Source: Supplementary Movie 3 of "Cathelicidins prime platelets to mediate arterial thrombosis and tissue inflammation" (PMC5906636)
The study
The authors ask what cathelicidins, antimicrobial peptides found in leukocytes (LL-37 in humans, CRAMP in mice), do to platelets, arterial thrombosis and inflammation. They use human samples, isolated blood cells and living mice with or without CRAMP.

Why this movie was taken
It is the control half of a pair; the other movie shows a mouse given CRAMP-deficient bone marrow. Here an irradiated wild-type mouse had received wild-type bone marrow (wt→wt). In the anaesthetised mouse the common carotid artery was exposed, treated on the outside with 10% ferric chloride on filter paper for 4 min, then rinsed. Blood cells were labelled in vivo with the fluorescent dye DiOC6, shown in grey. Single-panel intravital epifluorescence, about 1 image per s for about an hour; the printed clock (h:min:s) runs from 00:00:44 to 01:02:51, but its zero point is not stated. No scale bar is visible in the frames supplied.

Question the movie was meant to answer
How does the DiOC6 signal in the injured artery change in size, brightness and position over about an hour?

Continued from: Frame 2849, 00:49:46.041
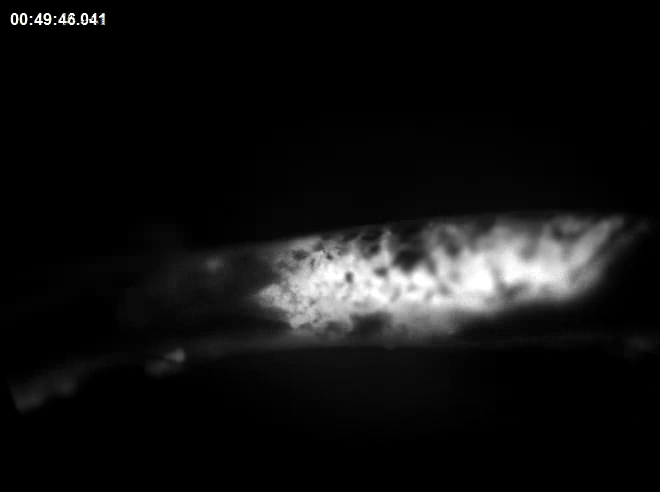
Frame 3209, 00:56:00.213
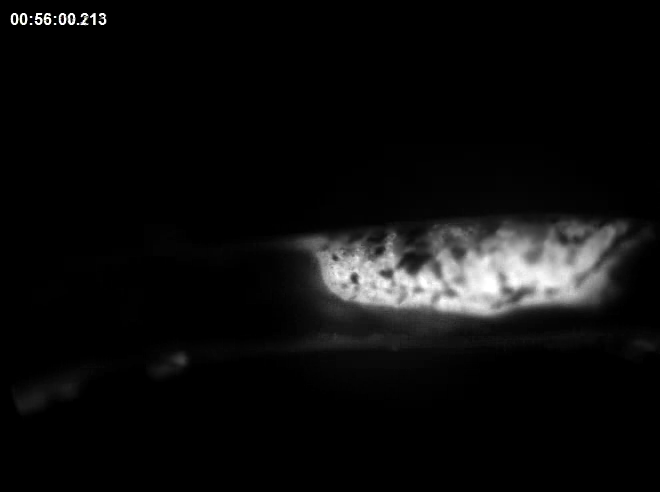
The thrombus sheds its newest growth again and returns to the same core, slowly at first and then quickly. The pitted head keeps its general form until about 51:50. By 52:56 its granular texture has smoothed, and by 53:55 its point has been cut back to a blunt, hazy face. A small pit in the neighbouring core stays equally clear, so this is not simply defocus; the head's aggregates were probably breaking into loosely held or moving cells. Meanwhile the channel beside the core gains diffuse signal until about 54:40, so material was still collecting there, or slowing, as the head retreated.

By 55:01 most of the head and the upstream fringe have gone, leaving haze and a few clumps near the opposite wall. A streaked sheet briefly crosses the channel at 55:16 and is gone by 55:31, probably loose cells drawn out by flow; by 56:00 the channel has largely cleared. Flow probably carried the material away as emboli, though none can be followed, so the bridging I inferred at 49:46 was weak.

The core keeps its pockets and a smooth, steep face, with a short spur along the attached wall. Repeated trimming to this boundary suggests stronger bonds or unseen fibrin inside it. The sharper upstream slits at 56:00 may mostly reflect refocusing.

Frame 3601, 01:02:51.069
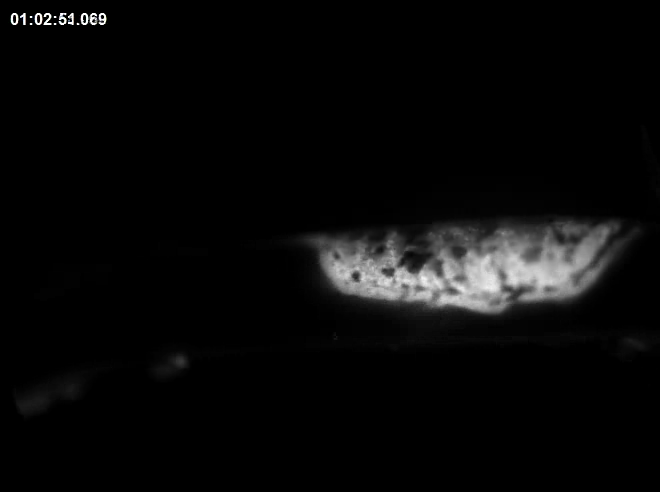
The thrombus ends the movie as a compact, still-attached core, with flow trimming it slightly and no lasting regrowth over nearly seven minutes. The core, the remaining haze and the line at the opposite wall all dim together between two images at about 56:07, as the focus changes, so that step is mainly optical. After it the channel's haze flickers and largely clears by 57:13, probably as loose cells leave. At the presumed upstream end, the blurred corner facing the channel recedes by 58:19 and becomes a smooth slope by 59:25, probably as shear removes weakly held platelets. Faint haze comes and goes beside the core from about 1:01:23 and is weak again by 1:02:51, so any recruitment there did not last.

The main pockets and pits stay in place, consistent with strong integrin bridges or unseen fibrin. After the 56:07 step the core's DiOC6 signal stays nearly level and its outline shrinks by only a few per cent, so neither bleaching nor cell loss is obvious; the late graininess is probably focus.

This control thrombus therefore repeatedly grew and shed material without shown complete occlusion. Earlier pauses ended in regrowth, so lasting stability is not established.

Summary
An injured carotid gathers platelets through adhesive receptors and soluble activators, while flow shear strips weakly held cells. Here a labelled deposit, probably platelet-rich, was already present at 00:44. It brightened and thickened through 05–07 min, extended along the vessel and gained a separate deposit beyond its presumed downstream end. By about 08:40 it spanned most of the visible lumen, and it then held that extent while filling in until about 18 min. From 18:42 its downstream end was reworked between successive images, about 7 s apart, and its upstream foot hollowed. By 26:39 the downstream clumps and separate deposit were nearly gone, and by 28:07 a dark channel ran beside a persistent core.

New aggregates filled this channel from 33:08; the filling peaked at about 40:14 and was largely lost by 41:56. Another head grew by 49:46, held until about 54:30 and had mostly cleared by 56:00. From then to 01:02:51 the core was only trimmed. Recruitment or lodging of fragments probably outpaced loss in each growth phase. The core was probably held by stronger integrin bridges or fibrin, which this label cannot show. Flow direction stays presumed.

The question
The movie answers this partly. Size rises from 00:44 to about 08:40, stays near that extent to 19:55, falls by 28:07, recovers twice (peaking near 40:14 and from 49:46 to 54:30), then returns to a compact core by 56:00–01:02:51. Position is clear: the core stays on the same straight-edged wall of the same segment, while growth and loss occur mainly in the channel and beyond one end. Brightness rises from very dim to widespread saturation by about 18 min and ends lower, though above the start. Much of that fall comes in two abrupt, largely optical steps, at about 20:03 and 56:07, so it is not a measure of cell loss. Saturation, dye uptake, bleaching and focus also prevent reading it as cell number. Complete occlusion is not shown. Other work reports that lack of haematopoietic CRAMP delays carotid occlusion and reduces thrombus size and stability (PMC10114025), but one control mouse cannot reveal that effect.

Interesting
First, the surviving core lies on nearly the same wall segment as the deposit at 00:44, and later growth was repeatedly trimmed back to it. Early platelets may be better anchored or fibrin-reinforced. I am confident of the overlap, not the cause. Timed photoactivation of labelled platelets, with P-selectin and fibrin antibodies, would test it.

Second, growth and shedding recur at irregular intervals, whereas non-occlusive thrombi elsewhere usually grow, shrink and then stabilise once (PMC13004377). In all three rounds the filling lasts for minutes, then goes within a few minutes. Narrowing may slow local flow and favour retention until shear or weak bonds release the aggregates. I am confident of the cycles in this mouse, unsure of the feedback. Simultaneous Doppler flow measurement and P2Y12 blockade would test it, with imaging farther downstream to catch emboli.

Third, several dark pockets in the core survive to the end, through many focus changes. They could be trapped red cells, fibrin or perfused channels. Their persistence is fairly certain, their contents unknown. Red-cell and fibrin labels, a late plasma tracer and optical sectioning would distinguish these.

